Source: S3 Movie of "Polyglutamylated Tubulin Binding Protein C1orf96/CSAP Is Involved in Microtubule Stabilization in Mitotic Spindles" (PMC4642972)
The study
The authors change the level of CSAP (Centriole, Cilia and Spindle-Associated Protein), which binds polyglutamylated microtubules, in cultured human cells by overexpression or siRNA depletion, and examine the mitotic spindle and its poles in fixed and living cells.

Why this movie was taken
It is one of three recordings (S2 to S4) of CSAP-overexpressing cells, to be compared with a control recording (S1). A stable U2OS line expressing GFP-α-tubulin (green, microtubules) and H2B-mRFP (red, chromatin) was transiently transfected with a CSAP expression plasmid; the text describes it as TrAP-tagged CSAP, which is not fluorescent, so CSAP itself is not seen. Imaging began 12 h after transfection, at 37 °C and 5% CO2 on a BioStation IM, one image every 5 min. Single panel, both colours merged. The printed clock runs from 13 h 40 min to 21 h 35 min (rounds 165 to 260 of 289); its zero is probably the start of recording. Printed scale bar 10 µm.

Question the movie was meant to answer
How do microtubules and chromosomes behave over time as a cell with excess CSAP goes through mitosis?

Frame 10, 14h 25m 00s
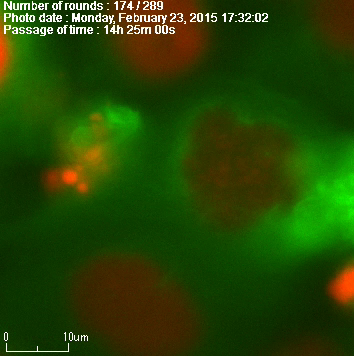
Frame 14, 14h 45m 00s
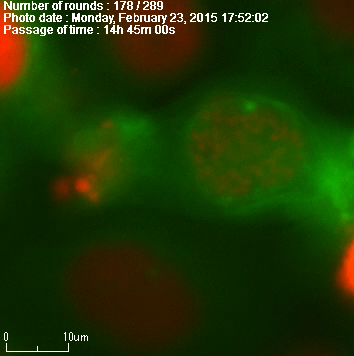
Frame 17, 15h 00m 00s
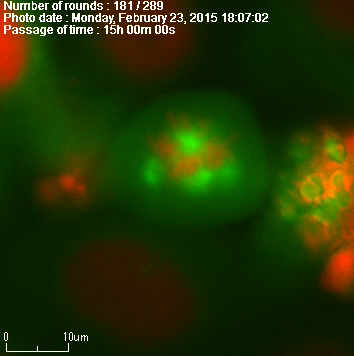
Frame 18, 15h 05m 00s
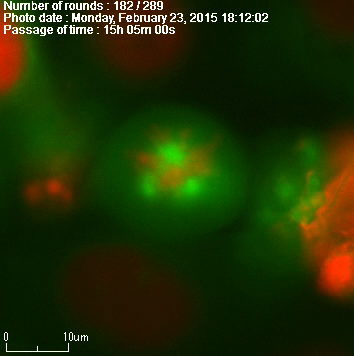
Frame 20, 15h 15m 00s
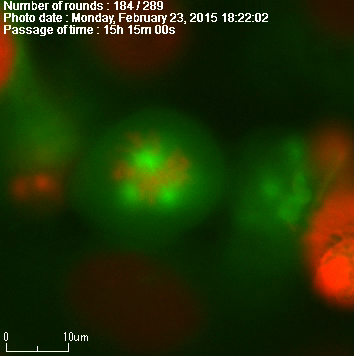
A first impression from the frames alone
Extra spindle poles form from curved tubulin bundles that gather inward, not from visible point-like centrosomes. Seen: at 14h45 the cell has one compact tubulin focus at the nuclear notch and curved fibres along its margin. By 15h00 there are about four foci around the chromosomes, and by 15h05 three. The notes trace the later foci to looped bundles lying away from the chromosomes. Known: interphase microtubules normally disassemble at mitotic entry, and dynein can gather leftovers. Inference: excess CSAP on polyglutamylated microtubules may protect long-lived interphase bundles, which are then swept in as poles without centrioles. This is a different route to multipolarity from centriole overduplication or pole fragmentation.

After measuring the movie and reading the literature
Extra spindle poles condense from scattered microtubule bundles
In all three filmed cells with excess CSAP (3 of 3; 0 of 1 control), ragged microtubule bundles appear around the chromosomes as the nucleus breaks down and gather into clusters, which in the cell studied here become extra spindle poles; the authors already reported centrosome-free poles forming at this moment, and what the bundles come from is untested.

First, the limits. No centriole marker, no labelled old polymer and no motor block exist in these movies, so the proposed cause, interphase bundles protected by CSAP and swept in by dynein, is untested. Two measurements that I first took as support, the rise in bright tubulin and its inward shrinkage, also occur in the control.

What is seen: in the target cell (1 of 1) a single sharp focus sits at the nuclear notch at 14h45, with fine fibres along the nuclear margin. Five minutes later ragged, looped bundles lie around the chromosomes. They become four clusters, then three as two merge. The one cluster I tracked moves from about 16 to 6 um from the upper focus between frames 15 and 19. A correction: frames 10-11 show a second sharp punctum over the nucleus, later lost. A second centrosome may hide in a cluster, so not every lower focus can be called centrosome-free.

Bundles or a ring before clusters occur in 3 of 3 CSAP cells and 0 of 1 control. S2 has a ring around the chromosomes. In S4 two central puncta already exist when a separate ring appears, though its contraction is small and rests mainly on the images. What separates CSAP cells from the control is number of peaks at first assembly: four, at least eight and at least eight, against two. One dim control at 5 min steps is thin evidence for absence.

Where the bundles come from is open. Visible precursors exist in 2 of 3 cells (marginal fibres in S3, faint mesh in S2). In S4 tubulin is almost uniform 5 min before the ring, which fits new growth better. Widefield images cannot tell new polymer from gathering of a diffuse array. I put surviving bundles at 30% and the authors' nucleation near the envelope at 45%; they can coexist.

The source paper already reports the main point: centrosome-free asters form immediately after envelope breakdown and not by fragmentation, and Fig 2B pictures the ring. It also finds extra gamma-tubulin foci in 44% of TrAP-CSAP mitoses, so centrosomal extra poles do occur. All six figures were opened; none shows the source of the bundles.

The route is familiar. Non-phosphorylatable MAP7 or low taxol leaves interphase clumps (PMC5778756), and paclitaxel and taccalonolides give peripheral microtubules that mature into asters (PMC4015978). What remains is a description of gathering and merging in one cell, with a similar look in two more: a modest addition.

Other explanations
(a) New nucleation at or near the envelope remnant (the authors): about 45%, compatible with a few surviving seeds. FOR: S4 frames 19-20; bright structure lowest in S3 and S2 at frame 14 and low in S4 until frame 19, then rising. AGAINST: the control rises too, so the rise is ordinary spindle assembly at least in part; in S3 frame 15 the left cluster lies several um outside the chromosomes; in S2 frame 16, 76% of structured tubulin is outside chromatin, although the control reaches 58-65% in frames 17-18.
(b) Surviving interphase bundles swept inward (first reader): about 30%; evidence above.
(c) Extra or fragmented centrosomes making all extra poles: about 15%. FOR: second punctum in frames 10-11 unaccounted for; the source finds 44% of TrAP-CSAP mitoses with extra gamma-tubulin foci (Fig 1E). AGAINST: clusters start extended and irregular; no focus is seen to split at 5 min steps; 71% of multipolar GFP-CSAP mitoses have two gamma-tubulin foci.
(d) Normal clearing of peripheral microtubules, seen because these cells are bright or sampled luckily: about 10%. FOR: control structure also contracts; one dim control at 5 min steps could miss it; such transport is cited as Rusan 2002 in PMC5778756 (original not opened). AGAINST: 2 peaks only in S1 frames 16-18.

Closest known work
Nearest: PMC4642972 (opened, source): same cells, same conclusion that extra poles without centrosomes arise at breakdown. Left as new: only the description of gathering (1 cluster tracked) and merging four to three (1 cell).
PMC5778756 (opened passages): non-phosphorylatable Ensconsin/MAP7 fragment or 1-2 nM taxol keeps interphase microtubules into prometaphase as clumps; taxol gave multipolar spindles. Nearly the first reader's mechanism; differs in protein, and clumps start in prophase.
PMC4015978 (opened passages): live GFP-tubulin HeLa cells in paclitaxel or taccalonolide form peripheral microtubules at mitotic entry, then multiple asters; NuMA needed for maturation (taccalonolide), paclitaxel asters coalesce. Very close in sequence; differs in agent and cortical start.
PMC317275 (not opened, abstract only): noncentrosomal microtubules in fly spermatocyte spindles.
The CSAP searches gave no other paper on this live sequence.

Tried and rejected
Rise in bright structure as evidence for new growth caused by CSAP: weakened, the control rises about 5-fold too. Shrinkage as a CSAP-specific sign: rejected, the control shrinks too. Sector coverage as a ring detector: failed, a normal spindle also scores 0.97, and the visible S2 and S4 rings score 0.58 and 0.22. Share of tubulin outside chromatin: not specific, control 0.40-0.65 in frames 16-18. S4 mean radius stays near 5 um (5.3, 4.8, 5.0, 5.1, 4.9, 5.3 in frames 20-25), so closing of the S4 ring rests on the images and a farthest radius of 7.3 to 5.3 um in frames 21-25. Duplicate frames and drift: rejected. Late main-movie radii and S2 frames 11-14 are contaminated by neighbours. S4 scale bar was read by eye.

